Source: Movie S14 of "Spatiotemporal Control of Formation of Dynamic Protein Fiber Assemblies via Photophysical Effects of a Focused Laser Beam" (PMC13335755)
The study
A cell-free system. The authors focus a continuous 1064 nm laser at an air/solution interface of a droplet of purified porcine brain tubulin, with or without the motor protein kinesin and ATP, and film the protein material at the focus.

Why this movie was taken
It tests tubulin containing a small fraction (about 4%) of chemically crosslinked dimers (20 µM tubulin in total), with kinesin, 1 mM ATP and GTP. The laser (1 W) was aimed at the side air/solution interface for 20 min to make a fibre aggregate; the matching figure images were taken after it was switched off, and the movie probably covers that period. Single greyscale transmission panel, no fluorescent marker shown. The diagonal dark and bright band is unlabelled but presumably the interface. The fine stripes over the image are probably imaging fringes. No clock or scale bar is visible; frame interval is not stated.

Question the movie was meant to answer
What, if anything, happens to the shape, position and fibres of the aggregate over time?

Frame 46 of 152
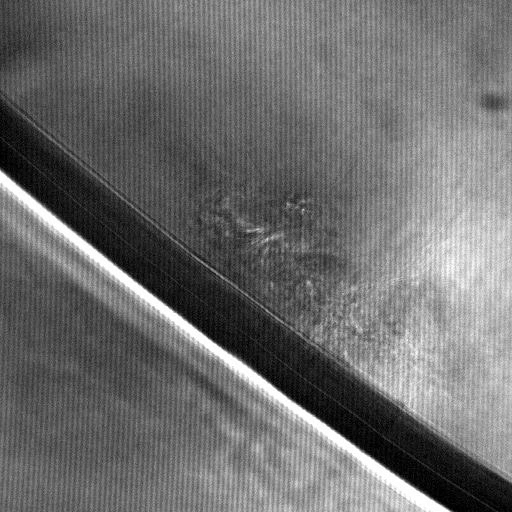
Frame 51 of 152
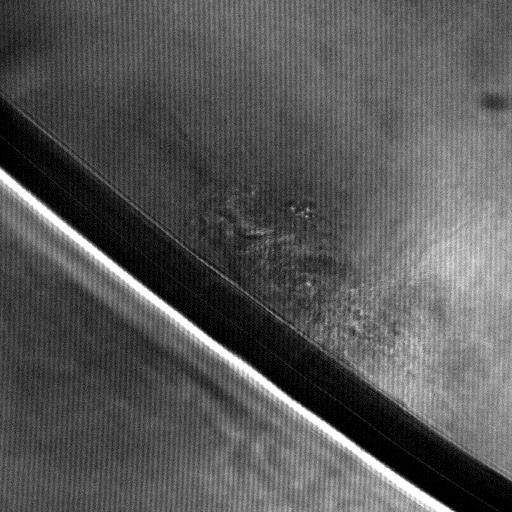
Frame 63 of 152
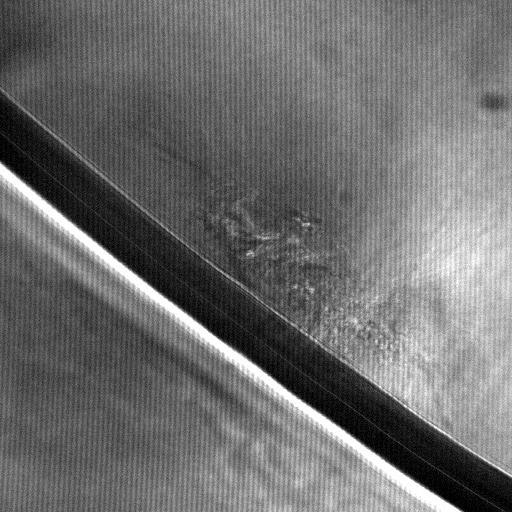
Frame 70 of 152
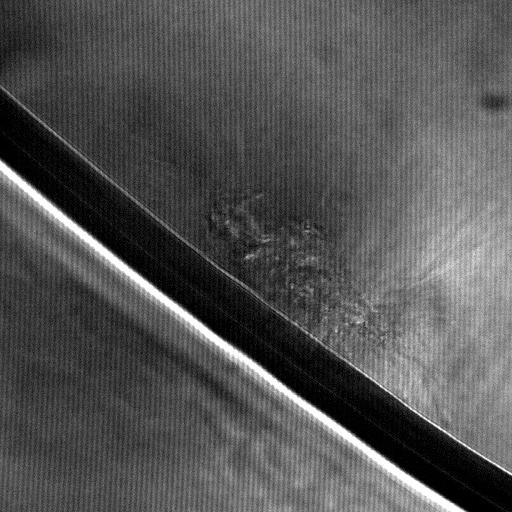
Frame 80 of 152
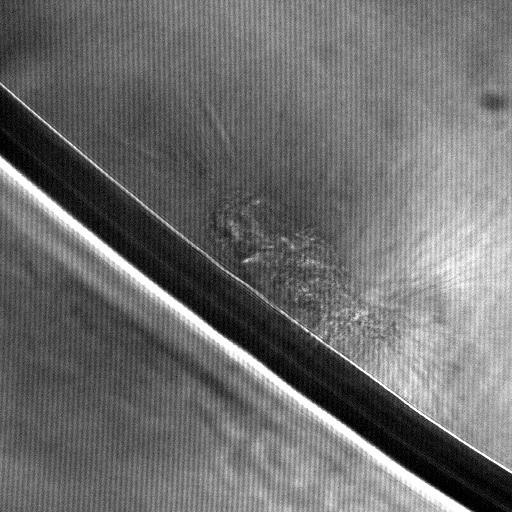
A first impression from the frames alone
The core contracts while its surroundings extend in the same droplet. Seen: from about frame 46 the grainy core becomes shorter along the interface and lower, while from about 80 bundles outside it become visible farther from the body. The interface moves little beside the core, and squeezing from it would not shorten the core along the interface. Established: motor-filament mixtures can contract or extend depending on filament length, density and crosslinking. Inference: the same motors and fuel could be contractile in the dense, crosslinked core and extensile in the dilute halo, with the laser having written the boundary between the two regimes. Elastic settling of the core plus independent focus drift could mimic this.

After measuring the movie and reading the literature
Protein fibre clump shrinks while one bundle lengthens
In one movie, a motor-containing clump of microtubules compacts to about 70% of its length and height over some 21 minutes and draws in material beside it, while one fibre bundle appears to advance outward; whether the motor's fuel drives the shrinking has not been tested for this kind of clump.

The test that would decide the cause is missing: no ATP-free crosslinked clump was filmed after laser-off, and there is no 3D view of this one. What follows rests on one crosslinked aggregate and one comparison movie per condition.

A clump of microtubules and kinesin, made by a laser at a droplet's edge, was filmed for 30 minutes, reportedly with the laser off. The first reader thought its core contracts while the surroundings extend. The first half holds; the second only in part.

The core compacts. A dust spot stays fixed, so the camera did not drift. Grains in the core move toward each other on both in-plane axes in every quarter of frames 46-151, fastest at first. Synthetic images with known strain are read back correctly, and reversed time reverses the sign. Tracked material shrinks to 0.73 along the interface and 0.71 in height. Two results temper this. Before the window, in frames 11-28, the core lengthened along the interface. And the core's visible outline stops shrinking near frames 105-116, then partly recovers. The interface moves 15 pixels, which cannot shorten the core lengthwise.

The surroundings do not simply extend. Beside the core's right end, material flows inward at 0.6-1.3 um/min early and more slowly later, as if pulled by the core. One upper-left bundle's visible front advances at roughly 4 um/min; thickening, focus or sideways sweep may add to this.

The comparison movies lean toward a motor but do not settle it. The ATP-free clump is nearly strain-free after frame 40, and the method recovers a -0.0014 contraction injected there. Yet in its first moments it shortens along the interface at that same rate, while widening in the other direction. With ATP and no crosslinks, contraction appears in frames 41-70 and 151-200, but the clump first lengthens, is about still in frames 71-150, and its later values are too small for the method. So contraction was seen once without crosslinks, not steadily. Slow elastic recovery of a gel irradiated for 20 minutes, or rolling in depth, remains possible.

The paper shows the shrinking core in stills (Figure 6b) but I found no passage that names or measures it. The nearest paper opened describes a kinesin-4 gel that contracts and then roughens outward; contracting microtubule networks are well known. What is left as new is compaction and an outward bundle at the same time, in one aggregate.

My judgement: a real, unremarked compaction of a known kind, with motor drive about as likely as not. A laser-written boundary between contractile and extensile regimes is not shown, and the inward-flowing flank speaks against one at the core's edge.

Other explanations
1) Elastic or viscoelastic recovery after laser-off plus cooling (about 25%). For: strain slows with time; the paper invokes elastic response; ATP-free S8 shortens early at the S9 rate. Against: S8's early change widens the other axis and ends by about frame 40 (about 2 min after its laser-off), whereas here both axes shrink past 1500 s. Not excluded for a crosslinked gel made by 20 min of irradiation.
2) Focus change, tilt or 3D roll (about 15% as main cause). For: the interface line sharpens, the paper notes focus shifts, and S9 has a sudden re-focus between frames 150 and 154. Against: continuous convergence on both axes; a simple tilt shortens one.
3) Evaporation or interface motion (about 5%). For: 15 px advance. Against: does not by itself shorten the core along the interface by 27%.
4) Depolymerisation of the rim (under 5%). Would erode edges, not bring interior grains together.
5) For the bundle only: apparent advance from thickening or focus (about 40%).

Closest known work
Nearest, PMC9835929 (passages opened): kinesin-4 with stabilised microtubules; at 10 uM tubulin a gel contracts globally, then its surface roughens with outward-pointing microtubules. Same: contraction, then outward surface structure, in one sample with one motor. Differs: different motor, no laser, two stages in sequence, a surface monolayer rather than a long bundle. Left as new: compaction and one outward bundle overlapping in time in a laser-made aggregate.
PMC4764591 (passages opened): dynein-driven contraction of microtubule networks in Xenopus extract, slowing exponentially to a final density. Differs: motor, extract, no protruding bundles described in the passages read.
PMC9388136 (passages opened): opposing motors give contractile or extensile states by composition; nematic and polar networks were not seen to coexist. Differs: two motors, uniform mixture.
PMC11383436 (search result only): light-dimerised kinesin contraction followed with a photobleached grid.
PMC10165807 (search result only): light-patterned extensile stress.

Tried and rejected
Outline and intensity-spread sizes in the fluorescence movies were unreliable (interface line, focus resets), so strain was used; those sizes do not show S9 shrinking steadily. The first strain run gave no output and a control run crashed; redone in checks. Rejected: drift; tracking bias; pure edge loss. Withdrawn after re-checking: the claim that ATP-free clumps show no comparable shortening at all, and any claim on S9 after frame 200. The core vanishing near frame 140 of S9 is a focus effect; it reappears by frame 154. Not run: Movie S12, and 3D tests, for which there are no data.

